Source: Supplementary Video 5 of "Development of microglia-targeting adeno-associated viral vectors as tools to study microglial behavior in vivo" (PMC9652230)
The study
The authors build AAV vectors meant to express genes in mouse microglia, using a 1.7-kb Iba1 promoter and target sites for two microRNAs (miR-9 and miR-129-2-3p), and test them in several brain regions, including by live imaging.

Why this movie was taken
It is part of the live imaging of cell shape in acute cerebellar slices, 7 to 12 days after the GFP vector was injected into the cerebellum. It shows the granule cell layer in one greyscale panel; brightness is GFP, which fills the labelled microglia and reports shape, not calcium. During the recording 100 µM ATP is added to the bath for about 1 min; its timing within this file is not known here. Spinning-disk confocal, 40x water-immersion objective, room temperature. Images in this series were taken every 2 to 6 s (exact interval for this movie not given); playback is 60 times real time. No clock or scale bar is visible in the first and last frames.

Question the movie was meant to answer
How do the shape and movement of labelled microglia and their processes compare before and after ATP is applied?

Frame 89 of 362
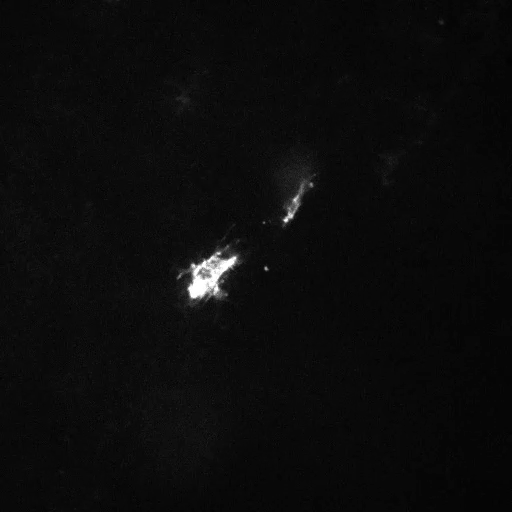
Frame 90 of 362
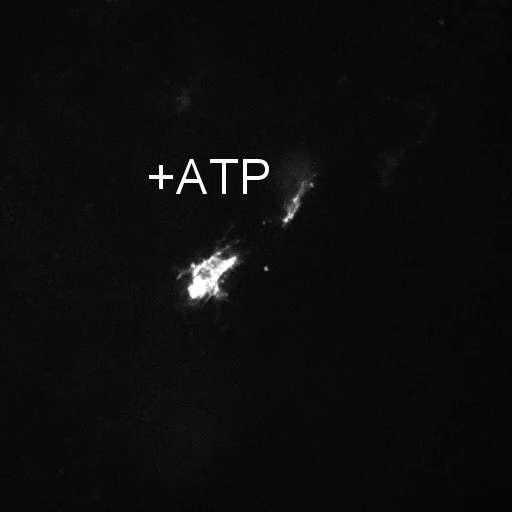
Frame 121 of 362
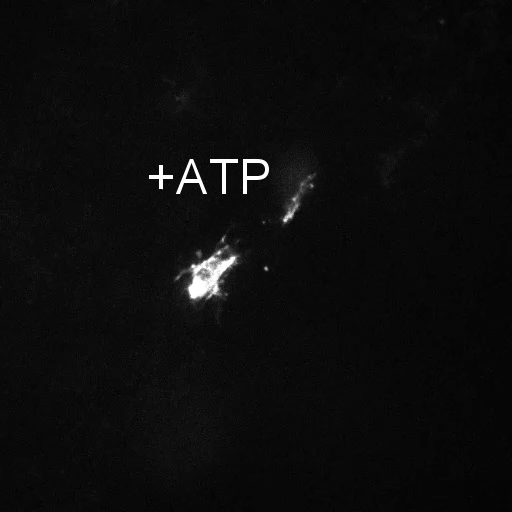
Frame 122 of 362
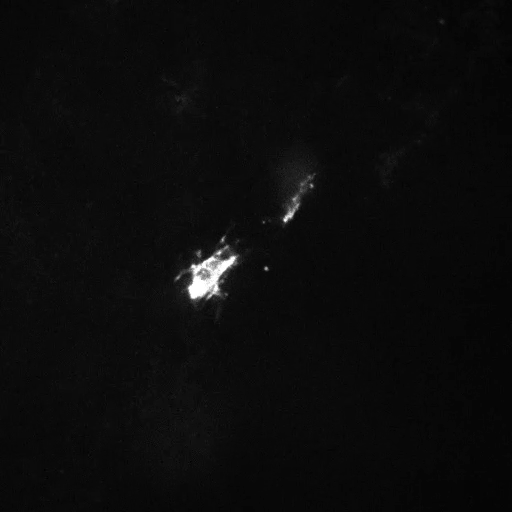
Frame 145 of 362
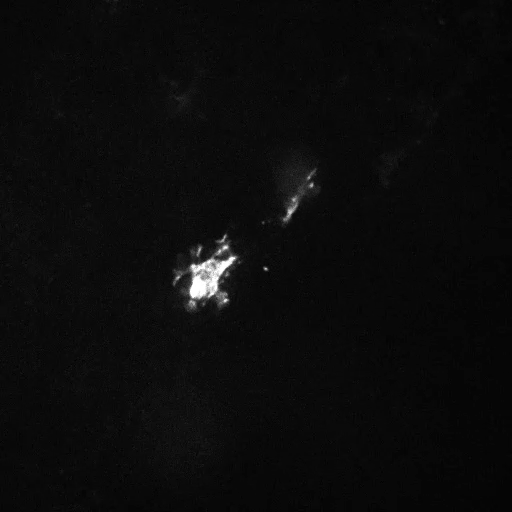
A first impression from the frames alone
Upper-end process grows to the neighbour's territory, opens a cup at a row of puncta, then withdraws. The upper-end process lengthens toward the neighbour's near tip. By frames 227-238 its cup lies next to the short row of faint puncta in front of that tip. By frames 248-257 the cup has collapsed to a thin fork, and by frame 269 the end has pulled back, without passing the puncta. Microglia are known to keep largely separate territories and to withdraw on contact, so this could be contact-dependent stopping between two purinergically activated cells. The notes treat the cup as a free ruffle or a contact with a granule cell. Contact is not resolved, and other tips also thin at this time, so general waning is a strong alternative.

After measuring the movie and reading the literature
Microglial tip nears neighbour, then folds back
After ATP was washed over a brain slice, one arm of one immune cell grew toward a neighbouring cell, opened into a cup about 10 micrometres short of it and shrank back; three of that cell's other cups, facing no visible labelled neighbour, also faded within the next 40 to 75 seconds, though more slowly, so one event cannot show that the neighbour was the cause.

What cannot be tested comes first. Only one arm of one cell approaches a labelled neighbour, in a single optical plane. Whether it touched anything, and why it withdrew, cannot be settled from this movie.

The described event is real. After ATP the bright microglia pushes out several arms ending in cups. Its upper-end cup moves from 30 px to 6.5 px from the nearest small punctum between frames 171 and 231, then recedes to 21 px by frame 267, folding into a fork on the way. Frames 62-89 show only a faint filament; sustained growth follows ATP.

No contact is seen. At closest approach the cup is still about 2.6-2.9 µm from the punctum and about 10 µm from the neighbour's tip (inferred scale), and the gap between them stays dark. The puncta are there from the first frame, stay in place and do not change when the cup arrives, so nothing shows that they belong to the neighbour.

The same cell offers a comparison, with a mixed result. Three of three other measured cups, facing no visible labelled neighbour, also rise and fade. The one whose reach was measured withdraws too, starting from its maximum at frame 244-245 against 230, with the same change from head to fork. So collapse does not need a neighbour. Against my reading, the neighbour-facing cup is the first to fade, by 36-72 s, lives shortest (42 frames against 51, 69 and 85) and falls fastest (17 frames against 29, 30 and 45). A detached arc nearby is as brief, but its parent is unknown and it lies in the same gap, so it is a weak control. That arc sharpens out of blur as the cup fades, showing that structures here move in depth. Loss of focus could therefore explain a fast fade as well as a neighbour could. Another lower process stays extended late, so the waning is not uniform.

The other GFP movie with ATP also shows ruffling heads without a close neighbour; none of five movies gave a second approach to score.

Fig. 6b pictures this cell with its arm extended and then shortened, neighbour cropped out; Fig. 7 and the supplement and review passages read do not address it. Process extension and retraction, growth toward ATP and suspected mutual repulsion are in print.

Ordinary ATP-evoked growth followed by tip turnover is the best account, at about 75%. What remains new is one faster collapse among four cups.

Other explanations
1) Neighbour-dependent stopping (about 8%). For: direction, earliest and fastest collapse of four cups, known tiling. Against: in-plane gap about 2.6 µm to puncta and about 10 µm to the tip never closed; puncta and neighbour tip unchanged; sister cups fade too. An unresolved or out-of-plane branch is not excluded.
2) Tip tilted or left the focal plane rather than withdrew (about 13%). For: single plane, A's unusually fast fade, arcs sharpening from blur nearby at frames 260-275. Against: the stalk shortens in plane gradually, from 77 to 54-57 px.
3) Engagement with an unlabelled granule cell (about 4%). For: cup shape. Against: no marker.
4) Drift or display artefact (less than 1%): static dots stay put in the same frames.

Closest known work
Nearest: PMC12157663 (opened), preprint: neighbouring microglia hypothesised to repel; brief contacts in mixed glia culture suggest contact-dependent repulsion, weakened by recombinant CD72. Same: the idea. Differs: resolved contacts there, none here; no ATP pulse in the passages read.
PMC8608893 (opened): retina culture and model, direct contact repulsion best explains spacing.
PMC5783715 (opened): continual extension and retraction, and growth toward ATP, in hippocampal slices; the ordinary explanation.
PMC10198441 (opened): cerebellar microglia motility in vivo, no ATP in the passages read.
PMC7250868 (opening only): phagocytic cups in spinal slices.
Left as new: only that this one tip faded sooner and faster than its three sister cups, n = 1.

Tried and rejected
Reach thresholds of 18-22 agree for A; at 28 the thin stalk breaks, so those dips were ignored. B's late reach varies with threshold and is given as a range. Tests for gap bridging, punctum movement or brightening, and a response of the neighbour tip were all negative. My first comparison called A's timing similar to the others; the jittered test showed A is clearly faster, so that wording was narrowed. Arc E was dropped as a main control because its parent is unknown.

